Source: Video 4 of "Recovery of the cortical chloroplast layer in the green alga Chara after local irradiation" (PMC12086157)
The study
The authors irradiate a small area of living internodal cells of Chara australis with intense blue light (450-490 nm, a few minutes) and follow the chloroplasts, cytoplasmic streaming and actin cytoskeleton there over hours to weeks. In these large cylindrical cells, chloroplasts are normally fixed in files in the cell cortex, while the endoplasm beneath them streams.

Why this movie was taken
It is part of the basic description of what happens in the irradiated area. It shows chloroplasts bleached by the light, filmed 5 hours after irradiation; no inhibitor is mentioned. A single greyscale panel, apparently transmitted light (bright field), with no fluorescent marker; the round to oval bodies are chloroplasts. The caption does not say where the irradiated area begins and ends in the frame, or which way the endoplasm streams. 14 frames; the printed clock runs from 0 to 390 s, so about 30 s apart if evenly spaced. Scale bar 25 µm.

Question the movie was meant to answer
What do chloroplasts in and around the irradiated area do over several minutes, in position, shape and movement, a few hours after irradiation?

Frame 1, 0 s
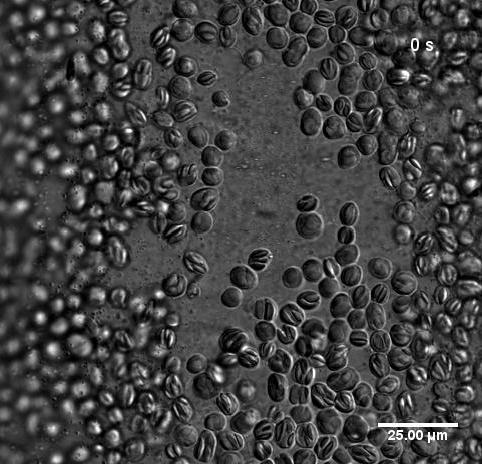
The subject is the periphery of a giant internodal cell of *Chara*. Normally its chloroplasts sit in files in the stationary cortex, held against actin bundles on their inner side. Myosins carrying organelles along those bundles drag the endoplasm beneath into streaming. Intense blue light injures this layer locally, probably through photooxidative damage to the chloroplasts. In earlier work with similar irradiation, chloroplasts rounded up, then detached within about 2 hours and left with the streaming endoplasm (PMC4493373). The movie asks whether those in and around this area stay anchored, move or change shape.

Five hours after irradiation, the cortex has lost its regular files here. An irregular window tens of micrometres across is largely empty of chloroplasts, with only short rows and isolated ones in it and at its edges. Chloroplasts crowd around it, so it is probably part of the irradiated area; its ragged, branching outline, blocked by crowded chloroplasts at both ends, fits a natural chloroplast-free neutral line less well. Many chloroplasts are rounded, and the stripes inside them may be starch grains or thylakoid stacks. At one edge a small body sends a dark strand about 4 µm long toward a striped chloroplast. At the upper edge an isolated chloroplast touches the rim of a much fainter, roundish, unstriped body. Greyscale cannot show which are bleached. Tiny particles in the window show that cytoplasm persists there, but one frame cannot reveal whether it streams. The blurred flanks reflect the cell's curvature, so shapes there are unreliable.

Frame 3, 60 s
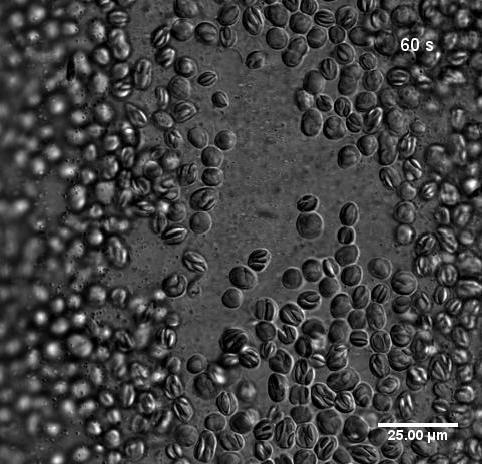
The chloroplasts around the window stay anchored while the cytoplasm next to them keeps moving. Over 60 s, neighbours along the edge and the short rows keep the same spacing to within about 0.1 µm, so most are still held by the cortex despite their disorder. Inside the window, bright particles and short streaks are in new places at each time point, which argues that the endoplasm there is still mobile. *Chara* streaming normally reaches tens of micrometres per second (about 70 µm/s in PMC8872768), so 30 s sampling cannot give its speed or direction.

A few chloroplasts turn without travelling far. Between 30 and 60 s, the isolated one at the window's upper edge goes from a round, unstriped profile to a striped oval, probably by tilting from face-on towards its side, while shifting only about 1 µm. The fine curved line beside it is the rim of the pale roundish body it touches, rather than a tether or a stromule; that body could be a swollen, bleached chloroplast or a vesicle. Another chloroplast, in the crowded cortex, swings its long axis. Loosened anchorage plus drag from moving cytoplasm could explain this turning. The small body keeps its dark strand, whose tip still reaches the striped chloroplast beside it, so it could be a protrusion or a flattened organelle seen partly edge-on.

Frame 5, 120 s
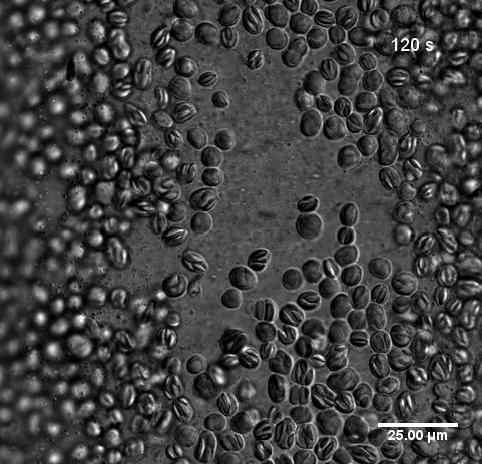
The cortex still holds nearly all its chloroplasts: over this minute the short rows, pairs and crowded margins keep their neighbours, and none moves into the empty window. Disorder here therefore does not mean general detachment. Fine particles and streaks in the window still differ at each time point, so the cytoplasm remains mobile beside these fixed organelles.

The isolated chloroplast at the window's upper edge keeps turning on the spot: its outline changes from a broad oval to a more upright one with bold stripes. Since it barely travels and stays against the pale roundish body, probably a remaining attachment acts as a pivot while moving cytoplasm or motors push it.

The small body and its strand hardly change, so nothing yet shows that the strand is actively moving, and its link to the striped chloroplast is unproven. At the window's lower margin, a large striped chloroplast has a faint pale border on one side that was there from the start and merely varies in strength. That is more likely slight tilting or focus than a loosening envelope.

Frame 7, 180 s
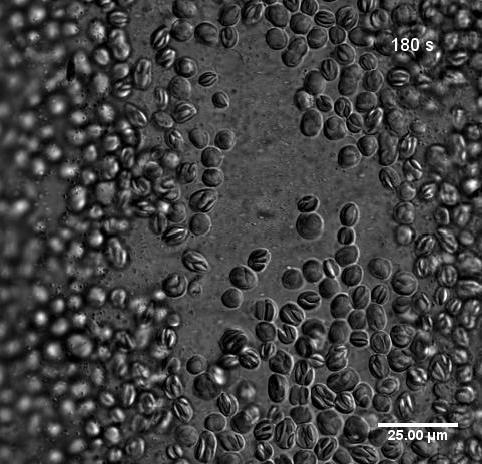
An anchored chloroplast has now been lost from the cortex. The isolated, striped chloroplast that had been turning at the window's edge is still in place at 150 s, with a narrower outline, but is gone by 180 s. Its last attachment probably failed and the streaming endoplasm carried it off, as reported for light-bleached chloroplasts in these cells (PMC4493373), so the earlier turning was likely a sign of weakening anchorage. At normal *Chara* speeds it would leave the field within one interval. Sinking out of focus is also possible, because the departure itself was not caught. The pale roundish body it had touched stays behind, so the two were not moving as one unit. A larger chloroplast nearby shifts about 2-3 µm toward its crowded neighbours and tilts between 150 and 180 s, but stays with them.

Most other chloroplasts hold their places, so release is individual rather than collective. Small particles still come and go in the window. The small body stays put, but the striped chloroplast it points at has crept about 0.6 µm away since the start, and a narrow gap now separates it from the strand's tip. The pale border on the large striped chloroplast at the lower margin persists, with no sign of progressive envelope loosening.

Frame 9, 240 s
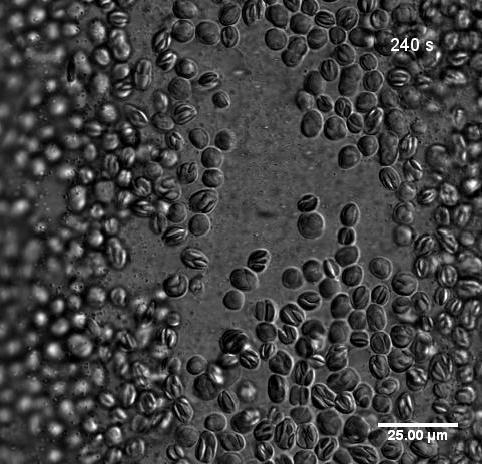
Cortical anchorage holds almost everywhere over this minute. The rows and pairs around the window keep their neighbours, mostly with sub-micrometre shifts, and no further edge chloroplast is lost. The one that vanished has not returned, which fits transport away better than a brief dip out of focus, though sinking deeper remains possible.

The endoplasm is still mobile: bright particles appear against one of the isolated chloroplasts at 210 s and are gone by 240 s. At 240 s two elongated, blurred bodies, seen at neither 210 nor 270 s in those places, lie near the upper-left edge of the window, so larger organelles probably pass beneath too.

The clearest change is in the crowded cortex beside the window, quiet until about 210 s. Several chloroplasts there overlap in depth at 180 and 210 s, but by 240 s a curved profile over one of them has disappeared, while most of its neighbours stay put. Probably a loosely held chloroplast, lying on top of anchored ones, slid or was carried away; a general focus change is unlikely, because the rest of the cortex looks the same. A striped chloroplast at the upper edge turns without leaving. The small body and the striped chloroplast beside it both shift by about 1 µm in the same direction while the strand between them shortens. They may be linked, or share the same push.

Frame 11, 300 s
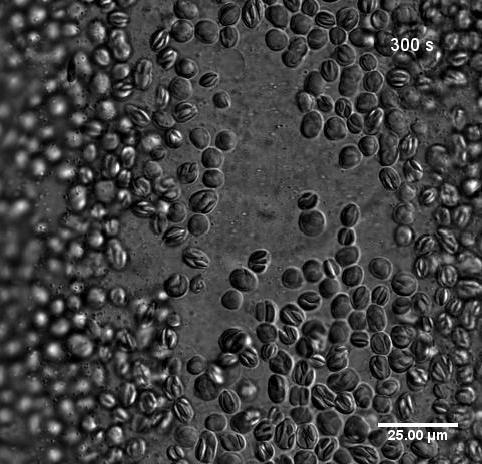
Cortical anchorage still holds around the window, with no further loss of an edge chloroplast, but a patch of crowded cortex just behind one edge is locally unstable. There, over successive 30 s steps, two blurred, overlapping bodies at 240 s give way to a ring-like profile at 270 s, then to a bright, out-of-focus body beside a small, darker one. Probably loosely held chloroplasts lying at different depths are tilting or sliding over one another. Replacement by a passing chloroplast is possible, since 30 s gaps prevent tracking identity.

A striped chloroplast next to this patch changes from a narrow oval to a rounder, brighter profile without leaving, so it probably rotates on remaining attachments. The isolated pair in the window jumps together by about 1 µm between 270 and 300 s, while the nearest row, some 10 µm away, moves less than 0.2 µm. The cortex as a whole therefore did not shift: the two chloroplasts share a hold that yielded slightly without breaking.

Particles in the window change again, so the cytoplasm is still mobile. At the lower margin, a bright spot that sat between the large striped chloroplast and its striped neighbour moves about 2 µm to the large one's flank by 300 s as the neighbour turns. It is probably a part of the neighbour or a small body between them. The rim of the pale roundish body at the upper edge is now visible farther round, about 10 µm from top to bottom.

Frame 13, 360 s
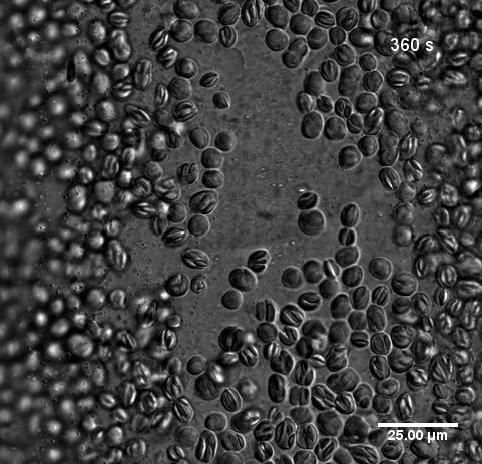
Most chloroplasts are still anchored around the window, and no edge chloroplast leaves. Instability continues in the crowded cortex behind one margin. There a boldly striped chloroplast brightens and blurs along its upper side by 330 s, then by 360 s appears as a narrower, darker oval with a bright, out-of-focus body next to it. Probably it tilted while a loosely held chloroplast at another depth slid over or past it, though 30 s sampling cannot separate this from replacement.

At the window's lower margin, the bright spot beside the large striped chloroplast moves on by almost 1 µm and separates from its flank between 330 and 360 s, while that chloroplast's stripes swing from oblique to upright. The chloroplast is therefore turning in place, and the spot is probably a separate body beside or beneath it.

The small body is rounder and its strand has nearly gone, while it stays in place. A flattened organelle turning face-on, or a protrusion being drawn in, would both look like this. Cytoplasm in the window remains mobile, with a bright particle near the isolated pair at 330 s and one against its upper member at 360 s, while the pair keeps its new position to within about 0.3 µm. Anchorage thus still resists this motion, with local exceptions where chloroplasts overlap.

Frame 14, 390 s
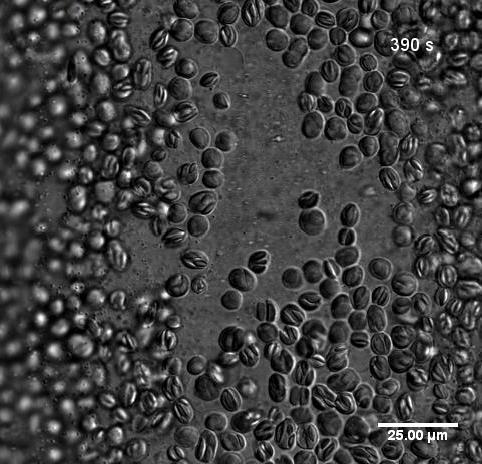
Cortical anchorage outlasts the recording. The rows, the isolated pair and the window's margins keep their neighbours through this last interval, and no further edge chloroplast is lost. The endoplasm is still mobile, as new particles and streaks appear in the window. A blurred body about 4 µm long lies near one margin where none was seen 30 s earlier. It could be a drifting organelle, perhaps a detached chloroplast, but its origin was not caught.

In the crowded cortex behind the opposite margin, the bright, out-of-focus profile beside a narrow striped chloroplast is replaced by one about 3 µm away, overlapping another. The anchored neighbours hardly shift, so a loosely held chloroplast at another depth probably slid or tilted; substitution is possible.

The small body is now a striped, nearly round profile about 5 µm across, without its strand. That favours a small, separate chloroplast that has slowly turned face-on over a retracted protrusion. The pale roundish body at the upper edge is still there, so it is held in the cortex as firmly as its neighbours. Over 390 s, therefore, most chloroplasts stay fixed, while a few turn and one edge chloroplast disappears.

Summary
In *Chara* internodal cells, chloroplasts normally sit in the stationary cortex beside actin bundles, along which myosins drive endoplasmic streaming. Five hours after intense blue light, this cortex has lost its regular files: an irregular window nearly free of chloroplasts is bordered by short rows and crowded, often rounded chloroplasts. From 0 to 390 s most of them keep their neighbours, so anchorage largely persists, while bright particles and streaks in the window are in new places at each time point, indicating mobile cytoplasm. An isolated chloroplast at the window's upper edge turns on the spot between 30 and 150 s and is gone by 180 s, probably because its last attachment failed and streaming carried it off. A pale, roundish body that it touched stays behind. A small body near another edge gradually loses a 4 µm dark strand and becomes a compact striped profile by 390 s, probably a small chloroplast turning. From 210-240 s onward, overlapping chloroplasts in a crowded patch beside the window tilt, slide or are replaced. An isolated pair jumps by about 1 µm between 270 and 300 s without coming loose. The window does not fill.

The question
The movie answers this partly. Most chloroplasts stay in position, the short rows to within about 0.5 µm over 390 s; a few loosely held ones shift 1-3 µm. A few turn on the spot, and one edge chloroplast disappears (present at 150 s, absent from 180 s onward). This fits earlier work in which bleached chloroplasts rounded up, detached within about 2 hours and left with the endoplasm (PMC4493373), with release here individual and still going on at 5 hours. Most shape changes look like rotation of flattened organelles, so swelling or contraction is not demonstrated. Rearrangement in the crowded cortex starts between 180 and 240 s and continues to 390 s. The 30 s interval hides streaming speed, direction and the departure itself. Greyscale does not identify bleached chloroplasts, and without a marked boundary or pre-irradiation frames, irradiated and neighbouring regions cannot be compared, nor the window's origin shown.

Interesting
1. The edge chloroplast pivots for about two minutes before disappearing. Stepwise loss of attachments could explain this. Confidence is moderate for pivoting and low for the mechanism, from one case. Faster imaging with labelled actin, plus actin or myosin inhibitors, would test it.

2. A faint, roundish, unstriped body, roughly 10 µm across, lies against the lost chloroplast's position from 0 s and stays to 390 s; its rim is visible farther round after the chloroplast has left. It might be a swollen, bleached chloroplast, a vacuole or another vesicle, and the lost chloroplast may have been held at its rim. Confidence is high that it persists, low for its identity. Chlorophyll autofluorescence with envelope and tonoplast markers, in z-stacks, would identify it.

3. A waisted, dumbbell-shaped chloroplast at the window's upper margin keeps its outline and position from 0 to 390 s. It could be an ongoing or stalled division, meaning plastids near the damage might help replenish the cortex; two overlapping chloroplasts are an alternative. Confidence is low to moderate. Hours-long z-stacks with FtsZ labelling, compared with unirradiated cells, would test this.

